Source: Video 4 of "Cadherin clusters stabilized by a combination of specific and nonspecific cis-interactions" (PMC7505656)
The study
The authors use single-molecule FRET, tracking and simulations to study lateral (cis) interactions between E-cadherin extracellular domains tethered by His tags to a fluid supported lipid bilayer. There are no cells in the movie.

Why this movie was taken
It is the low-coverage control. Wild-type E-cadherin labelled with Alexa 555 (donor) or Alexa 647 (acceptor) is bound to a DOPC/DGS-NTA(Ni) bilayer at the donor and acceptor concentrations used in another condition, but without the unlabelled E-cadherin added elsewhere to raise coverage. Estimated coverage is about 0.2 E-cad/µm². Imaging is prism-based TIRF with 532 nm excitation, chosen to excite the donor. Layout: the same field split by emission colour, donor channel left and acceptor channel right, as labelled. Spots are fluorescent objects; acceptor signal can report energy transfer from a nearby donor. Camera acquisition time was 50 ms; the clip's playback speed relative to real time is not stated and no clock is printed. Scale bar 10 µm.

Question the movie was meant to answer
At low surface coverage, what signal appears in the donor and acceptor channels, and how do the spots move and persist over time?

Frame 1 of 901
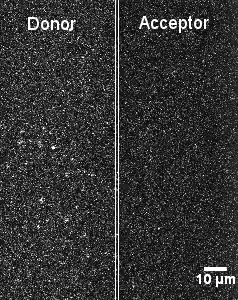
The system is a stripped-down adherens junction surface: E-cadherin extracellular domains held by His tags on nickel-chelating lipids in a fluid bilayer, so each protein should diffuse laterally with its lipid anchors. In cells, E-cadherin binds partners across the junction (trans) and neighbours on the same membrane (cis). With no opposing membrane and no cytoplasmic tail or actin, this preparation isolates the cis contact, which structural work places between EC1 of one molecule and the EC2 region of the next [PMC3847041], and which was not detected in solution even at high protein concentration [PMC4806357].

The 532 nm light excites mainly Alexa 555, so a spot in the acceptor channel would suggest that an Alexa 647-labelled cadherin sits within several nanometres of a donor. At about 0.2 E-cad/µm², neighbours are typically a micrometre or more apart, so only collisions or lasting cis association would bring them into that range.

At the start, the cadherins look mostly unassociated: roughly ten compact donor spots rise above the noise, while the acceptor channel shows one weak point, at the position matching a donor low in the field and left of centre. That could be a donor-acceptor pair, bleed-through or a contaminant. The visible donors are far fewer than the coverage predicts, probably because fast-diffusing molecules blur within a 50 ms exposure and unpaired acceptors stay dark. One frame cannot show mobility, or exclude brief or donor-only pairs.

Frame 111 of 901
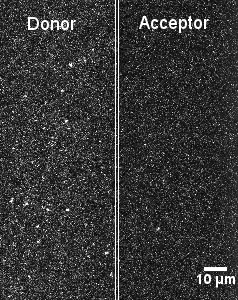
Most donor-labelled cadherins remain mobile and unpaired. Nearly every bright donor sits somewhere new within a few tens of frames while the number stays roughly similar, which fits molecules diffusing on fluid lipid anchors, though bleaching or unbinding offset by arrivals could contribute. A few move less: a donor at the left edge stays within about 2 µm from frame 69 to 99, and a dim one low on the right wanders only a few micrometres from frame 35 onward.

One object behaves differently: a donor spot low in the field, left of centre, stays in place in every frame, with an acceptor spot at the matching position throughout. Several dimmer emitters are also fixed from the start, seen in both channels when frames are averaged. Energy transfer in stuck donor-acceptor pairs or small aggregates could explain them, but so could broadly emitting contaminants. Because they do not diffuse, they are poor evidence for cis association.

Some bright mobile donors also give a faint, brief acceptor point. Their average acceptor signal is only about a tenth of the donor signal, as bleed-through would give, so no mobile energy transfer is convincing.

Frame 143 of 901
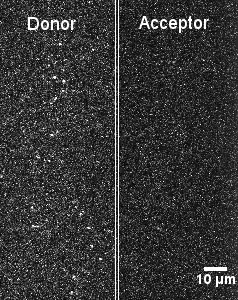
Most labelled cadherins keep diffusing as donor-only molecules: spots continue to change position between samples, and no mobile acceptor spot persists. Not all are continuously mobile. Two donors near the right edge of the donor field are held, one from about frame 119 to 137 and the other from 121 to 141, and both are gone by 143. Neither has a matching acceptor signal even when the hold is averaged, so this pause gives no sign of donor-acceptor pairing. Temporary trapping at bilayer defects, or small donor-only or dark-partner associations, could explain it, and the holds could have ended by release, bleaching or blinking. A dimmer donor low on the right also stays near one place across the interval.

The stationary object remains present in both channels in every frame. Its brightness varies from frame to frame, but no more than noise would cause and without any trend, so it gives no sign of blinking, dissociation or a change in transfer. At 143 an elongated donor signal lies there, perhaps a neighbour passing by.

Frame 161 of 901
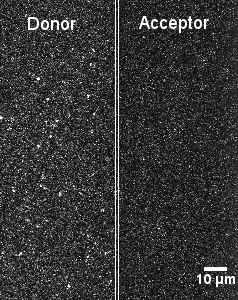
The donor-labelled cadherins show a mix of free diffusion and slower or paused motion, still without convincing energy transfer. Many spots lie somewhere new at each sample, as expected of molecules on fluid lipid anchors. Three donors in the upper field, including two close neighbours, hold nearly the same positions from frame 143 to 149, and all are gone by 161. Another, nearer mid-field, stays almost in place from 143 to 159; at 161 a spot lies one to two micrometres away, possibly the same molecule released.

Pauses are therefore common. None of these donors has an acceptor counterpart beyond the faint level expected from bleed-through, so bilayer defects or unusually slow lipid anchoring probably explain them as well as cis association would, though donor-donor or dark-partner contacts would be invisible here.

The stationary object low in the field stays in place in both channels through 161, which fits an immobilised emitter better than a diffusing cis pair.

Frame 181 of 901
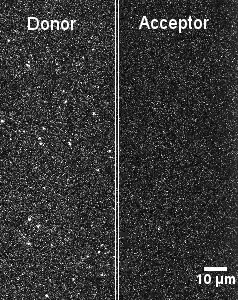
Most donor-labelled cadherins keep diffusing unpaired, but a minority are held at fixed sites. One donor in the upper field stays in place from frame 161 to 177 and is not evident at 181. A second, higher in mid-field near the donor field's right edge, is seen at its place in nearly every frame examined across the interval, so it is more likely one trapped molecule than several caught in turn. A donor at the left edge hardly moves until 178, then appears one to two micrometres away, consistent with release. Two more, low in the field, are held for most of the interval. None has an acceptor partner above the level bleed-through would give, so trapping or slow anchoring explains them more simply than cis binding.

The stationary low object persists in both channels without fading. A steady signal fits an immobilised emitter, but cannot separate energy transfer in a stuck aggregate from a contaminant that emits in both channels.

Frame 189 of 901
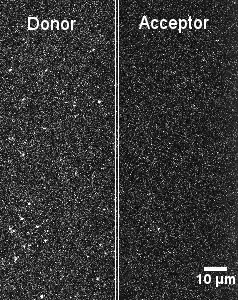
The donor-labelled cadherins still behave mainly as diffusing, unpaired molecules, and the trapping seen earlier turns over. By 184 most spots from 181 have no counterpart in place, including the left-edge donor and the one held high in mid-field near the right edge. Release, bleaching or unbinding could each explain their loss.

The donor at the bottom edge appears about two micrometres away by 185, if it is the same molecule, then holds until 189. It has no clear acceptor partner. Faint signals that recur in mid-field from 181 to 189 include emitters fixed since the start of the clip, so they add nothing about cadherin mobility. Several donors lie together low on the left at 189, but at micrometre spacings far beyond cis contact.

The stationary object stays visible in both channels. Its donor and acceptor signals vary independently from frame to frame and only as noise would, with no drop in one matched by a rise in the other, so nothing here reports a change in energy transfer.

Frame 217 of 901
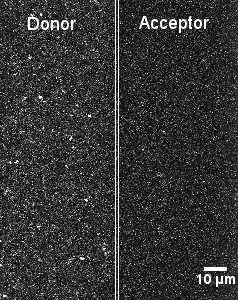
Most donor-labelled cadherins still move as unpaired molecules while a few are caught and others leave. The low-left donors grouped at 189 had mostly scattered or vanished by 193, which supports a chance gathering over cis clustering. New pauses appear later: two bright donors in the upper field keep nearly the same positions from 213 to 217, and one in the lower-left corner from 209 to 217. None has a clear acceptor partner, so bilayer trapping remains the simpler reading.

The stationary low object remains in both channels throughout, with no lasting change.

A faint acceptor signal also appears in the upper-middle field, for example near 198 and 208, matching a weak donor that has occupied one site since the start of the clip. It is a second immobile emitter visible in both channels, dimmer than the first, rather than a brief encounter between diffusing cadherins.

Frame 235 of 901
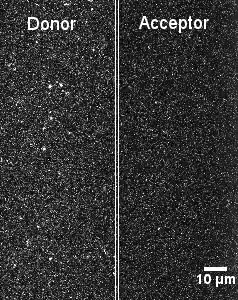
The cadherins continue to alternate between free diffusion and temporary holding, with no sign that neighbours pair. The lower-left-corner donor that paused earlier stays bright through frame 227, is fading at 229 and is gone by 231, so that hold ended by release, unbinding or photobleaching. In the upper field, a donor appears at 229 and keeps its place through 235, and a neighbour about 5 µm away is held from 233 to 235. Below them, the brightest mid-field donor at 232 has no match in place at 235. A spot about 3 µm away may be the same molecule, so mobility probably varies between molecules a short distance apart. That favours local trapping or different lipid attachment over a bilayer that has lost fluidity.

A weak donor low near the right edge stays at one site throughout and is probably another immobilised object. The known stationary object persists in both channels. The brighter held upper donor gives a weak acceptor point at 233, but a signal this small beside a bright donor fits bleed-through as well as energy transfer.

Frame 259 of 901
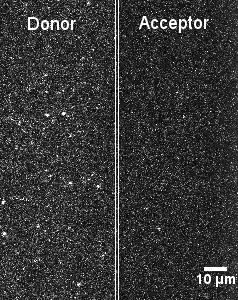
Most labelled cadherins still diffuse as unpaired donors, but the held minority is now easier to see. A donor at the left edge, low in the field, appears around frame 239 and keeps its site through 259. Another near the donor field's right edge holds from 239 to 259, one in the upper mid-field from about 249 to 259, and a third in mid-field wanders within about 3 µm across the interval. A bright donor about 7 µm from the upper mid-field one at 259 is too far for cis contact with it. That bright donor does have an acceptor point at its matching position at 259; it could be a brief encounter with an Alexa 647 cadherin, but bleed-through from a bright, slow donor plus noise could look the same. The other held donors have no clear partner, so defects in the bilayer or slower lipid anchoring remain the likelier cause, with dark-partner contacts not excluded. The upper pair held at 235 is no longer evident at 243, so holding still turns over.

The weak donor low near the right edge persists, an immobilised object. The known stationary object stays in both channels with no trend.

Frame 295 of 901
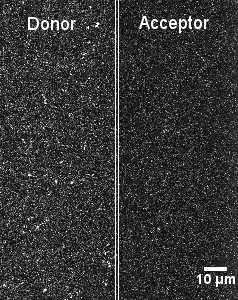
Most donor-labelled cadherins still diffuse unpaired, but one mid-field donor now shows a much longer hold than most. It is visible at essentially the same site in nearly every frame examined from 259 to 295, wandering only about a micrometre, while spots around it come and go. Averaged over the hold, its acceptor signal is only about a tenth of its donor signal, the level other bright donors give and what bleed-through predicts. A bilayer defect or slow anchoring therefore explains it better than cis pairing, though a dark partner or successive molecules caught at one site remain possible.

Other holds turn over. The upper mid-field donor and its bright neighbour are both within about a micrometre of their earlier positions at 265, then gone by 271. The left-edge donor lasts until 273 and is absent by 277. A bottom-edge donor recurs near one place through 285, and another, several micrometres away, is held from 285 to 295. Bleaching, unbinding or release could end each hold.

The known stationary object stays in place in both channels, elongated at 295 beside faint neighbours. Mobile cadherins show no convincing energy transfer.

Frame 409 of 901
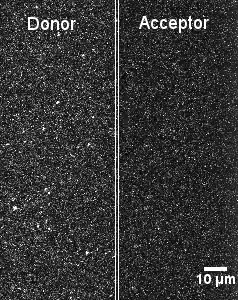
Most donor-labelled cadherins still turn over between samples, while two long holds end. The mid-field donor held since about 259 stays within roughly a micrometre of its site through 367 and is gone by 371. The bottom-edge donor held at 295 keeps its place through about 393 and is not evident at 409. Such persistence fits trapping at a defect or unusually firm anchoring, though successive molecules at one site cannot be excluded.

Late in the mid-field hold, from about 335 to 367, faint acceptor points recur at its matching position and the averaged acceptor signal roughly doubles to about a quarter of the donor signal, while the donor does not measurably dim. That is the best candidate so far for an Alexa 647 neighbour at a donor, but without donor loss it falls short of FRET, and the donor is trapped rather than diffusing. The bottom-edge donor gives a steady, weaker acceptor signal that fits bleed-through.

The stationary low object stays in both channels. Two donors close together at 409 are still micrometres apart, too far for cis contact. After about 350, bright donors average roughly half the number seen over 301–350, but individual samples scatter widely.

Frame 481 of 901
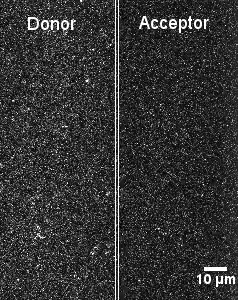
Free donor-labelled cadherins keep turning over across the bilayer. The two neighbours at 409, the bright donor on the left and the one near the bottom are all gone from their sites by 421. A spot about 5 µm from the bright one's site could be the same molecule, but the sampling cannot link them. A fainter donor near the left edge, in the upper mid-field, arrives at about frame 441 and is held through 481, without an acceptor signal, so long trapping still occurs and is easily missed when the molecule is dim.

The stationary object stays in both channels, so it still behaves as an immobilised emitter. At 481 its donor signal extends into an irregular arc several micrometres long. That is probably too far for one cadherin to diffuse in 50 ms, so passing neighbours are likelier than one blurred molecule, and no matching acceptor brightening suggests cis pairing.

Compact donors are sparse at 481, close to the low average of this stretch of the clip, which alone does not establish progressive bleaching. Mobile cadherins still show no convincing energy transfer.

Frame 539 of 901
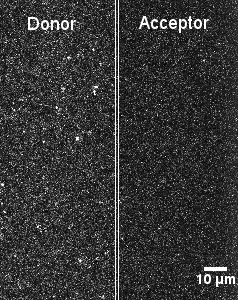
The labelled cadherins still exchange quickly across the bilayer and show no clear pairing. About ten donors are visible at 539, several of them fixed emitters, against few at 481; over the interval the average number barely changes, so the fuller field is mostly fluctuation rather than a refilling. A bright mid-field donor is held from 531 to 539 after being absent at 529. Two bright signals nearby at 539 lie about 2 µm apart, too far for cis contact.

Two faint holds last longer. The left-edge donor that arrived earlier stays until about 515. A new one, left of mid-field, occupies its site almost continuously from about 483 through 539, with no convincing acceptor partner. It was absent before, so a molecule has been caught there, probably by a defect or unusually firm anchoring.

The stationary low object persists in both channels, as does the weak donor low near the right edge. The upper mid-field signal seen from 520 to 539 is another fixed emitter, present all along. An acceptor point in the upper field at 539 also marks a fixed emitter, with a dim donor counterpart, and is not a new encounter.

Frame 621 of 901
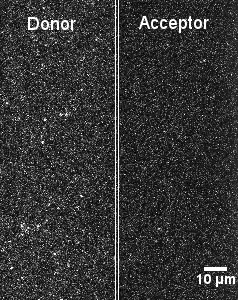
Most donor-labelled cadherins keep exchanging quickly. The bright mid-field donor and the left-edge spots from 539 are gone by 553. A bright donor present then has no counterpart in place at 566; a spot about 7 µm away could be the same molecule, but the sampling cannot link them. Against this turnover, the faint donor left of mid-field stays at its site through the whole interval, and another takes up a site at the bottom edge from about 611. Loose groups appear beside the stationary donor at 594 and 621, and a pair in the upper mid-field at 621. Spots resolved micrometres apart are not touching each other, and the changing membership fits chance gatherings.

The stationary object stays in both channels, so it has neither bleached nor detached.

The upper acceptor point seen at 539 is visible again at 621 and in most frames between. A dim donor spot occupies the matching position in most frames too, so it is a second fixed object emitting in both channels, like the stationary one, rather than a diffusing cis pair or a camera artefact.

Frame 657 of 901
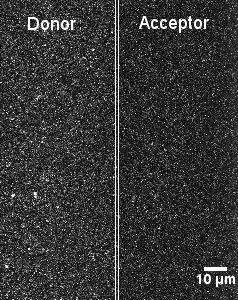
Most labelled cadherins still exchange as unpaired donors, with some moving slowly enough to be resolved. At the left of mid-field, two donors at 633 have possible counterparts one to two micrometres away at 639. One site becomes an irregular, multi-lobed signal at 645 and is gone by 651, which fits passing neighbours or one molecule blurred by movement better than a lasting cluster. Two bright donor signals are present at 657, about 10 µm apart. One is double-lobed and was already at its site at 651; its lobes are far beyond cis-contact distance, and neither signal has a convincing acceptor partner. A donor at the top of the field recurs at one site between 627 and 651, another probable trap. The faint donor left of mid-field and the one at the bottom edge stay held throughout.

The stationary low object is present in both channels in every frame. Its donor looks dim at 651 and 657, but both values lie within its usual frame-to-frame noise, so the dimming says nothing about energy transfer or bleed-through.

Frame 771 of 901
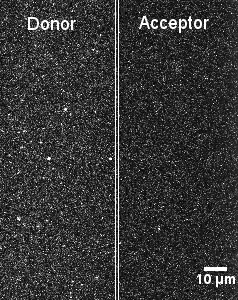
The donor-labelled cadherins go on exchanging between samples without visible pairing. The two bright donors at 657 are gone from their sites by 676, and compact donors are few at 714. Four distinct ones are present by 771, spread through the upper, middle and left field. None has a clear acceptor counterpart, so these are probably slow or briefly held donor-only molecules.

The faint donor left of mid-field is still at its site at 771, where it has stayed almost continuously since about 483, by far the longest hold of a molecule seen to arrive. The bottom-edge donor that settled around 611 leaves or goes dark at about 760. Neither has more than the trace of acceptor signal that bleed-through would give, so firm anchoring or a bilayer defect is likelier than cis binding, with a dark partner not excluded.

The stationary low object remains in both channels, immobilised and unbleached. A weak donor in the upper field also stays at one site, as it has since the start of the clip, with a faint acceptor counterpart, so it is another fixed emitter rather than a newly trapped cadherin.

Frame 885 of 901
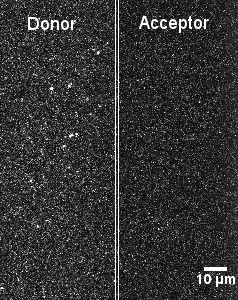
The labelled cadherins still turn over without visible pairing, even this late in the clip. The bright donors at 771 have mostly left their sites by 790, and a bright, elongated one in mid-field at 809, held from 801 to 813, is gone by 828. The faint donor left of mid-field, held since about 483, is last reliably seen around 785, so even this very long hold ends, by release, unbinding or bleaching. Resolved donors are few at 847 but numerous at 866 and 885, so bleaching has not emptied the bilayer; arrivals, blinking or molecules slowing enough to be resolved could replenish them. At 885 several lie in the upper and middle field, the closest bright pair about 2.5 µm apart, one of which has kept its site since 863. That spacing is far beyond cis contact, and none has a clear acceptor partner.

The stationary low object stays in both channels, its donor irregular at 847. The weak upper-field donor also remains fixed at its site. A brighter donor about 2 µm from it at 885 is a passing neighbour, since the fixed one is still there.

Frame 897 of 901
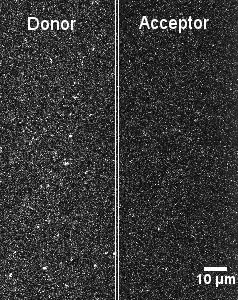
The labelled cadherins alternate between diffusing and being held right to the end of the clip, and this closer sampling shows holds of different lengths side by side. A mid-field donor keeps its site in every sample from 885 to 897, while the neighbour about 2.5 µm away has left its position by 887, so their proximity was a chance meeting. The bright upper donor stays until 891 and is gone by 893. Another near the right edge is held from 887 to 895, and one near the bottom appears by 893 and stays through 897. Release, bleaching or unbinding could end these holds.

Two of these held donors show weak acceptor points at their matching positions: the mid-field one at 887 and the bottom one at 895 and 897. Both are bright, slow donors, from which bleed-through is easiest to see, so local trapping or firmer lipid anchoring remains more likely than cis pairing, though a brief contact with an acceptor cannot be excluded. The stationary low object persists in both channels. At this coverage, lasting acceptor signals still come only from immobile objects, and mobile cadherins show no convincing energy transfer.

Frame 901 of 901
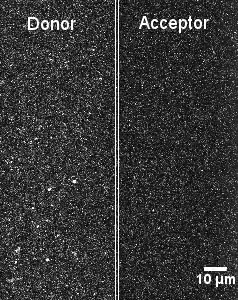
Donor-labelled cadherins keep exchanging to the end, and the last exposure brings a weak candidate for energy transfer. The mid-field donor held from 885 has left its site by 899, so that trap has released its molecule, or the dye has bleached or blinked. The bottom donor is faint at 899 and gone by 901. One donor low in the field shifts only about a micrometre between 899 and 901, and another below it barely moves, while a brighter neighbour is new at 901, so fast and slow molecules still coexist.

A modest donor several micrometres above the stationary object has an acceptor point at its matching position at 901. The point is stronger relative to its donor than most, which would suit a brief encounter, but it appears in one exposure with none to follow, and bleed-through plus coincident noise could look the same. The stationary object remains in both channels at 899 and 901, and the weak donor near the right edge persists. Sustained cis pairing remains undemonstrated here, as expected at low coverage.

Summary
E-cadherin extracellular domains are held by His tags on nickel-chelating lipids, so each can diffuse with the bilayer and meet neighbours only through its ectodomain. Alexa 647 should light up efficiently only when an Alexa 555-labelled cadherin comes within nanometres. At about 0.2 E-cad/µm², typical spacing is a micrometre or more, so such meetings should be rare.

Throughout frames 1–901, donors appeared sparsely and mostly changed position. About a third of bright donors had a spot within 2 µm two frames later, about a tenth after ten frames and almost none beyond chance after a hundred. A minority were held: a mid-field donor from about 259 to 367, a bottom-edge one from 285 to 393, and a faint one left of mid-field from about 483 to 785. Bright donors averaged roughly 6–10 per frame up to 350, 4–6 until about 850 and 8 at the end, so bleaching did not steadily empty the field. One object low in the field stayed put with steady signal in both channels, and several dimmer fixed emitters did the same. I give frame numbers because the real-time interval is unknown.

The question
At low coverage, the donor channel shows sparse spots that mostly turn over, with a minority held from a few frames to about 300. The acceptor channel is nearly empty. Its lasting signals belong to immobile objects with donor counterparts: the bright one low in the field (1–901) and dimmer ones, including the upper point seen at 539 and 621. Some bright mobile or held donors also give faint acceptor points (233, 259, 353–365, 887, 895–897, 901). On average the acceptor signal at mobile donors is about a tenth of the donor signal. The same fraction, slightly lower, appears in the higher-coverage wild-type movies, so bleed-through is the simplest reading.

The movie answers partly. It shows no convincing sustained energy transfer between mobile cadherins, as expected if cis pairing is rare at low coverage. Noise, motion blur and donor-only or dark-partner pairs prevent excluding brief association. Without a known frame interval, lifetimes cannot be given in seconds.

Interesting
1. Neighbouring cadherins differ in mobility: some stay put while spots nearby move on (259–367, 483–785, 885–897). Bilayer defects or tighter nickel–His anchoring could cause this, although unseen cis partners could too. I am confident of the holding but not its cause. Tracking a cis-interface mutant and a labelled lipid in the same bilayer would separate these.

2. The immobile objects emit in both channels throughout. Their acceptor signal is mostly from a quarter to nine-tenths of the donor signal, more than bleed-through from mobile donors gives. In the brightest, the two signals neither fade nor vary together beyond noise. They could be stuck donor–acceptor aggregates or broadly emitting contaminants. I am confident they are immobile, but not that they show FRET. Direct 640 nm excitation, acceptor bleaching with donor recovery, and a bilayer without protein would test it.

3. Late in the mid-field hold (335–367), the acceptor signal roughly doubles without measurable donor dimming. A nearby Alexa 647 cadherin, or an unrelated emitter close by, could cause this. My confidence that the rise is real is moderate, and that it is FRET low. Alternating donor and acceptor excitation would show whether an acceptor arrived.

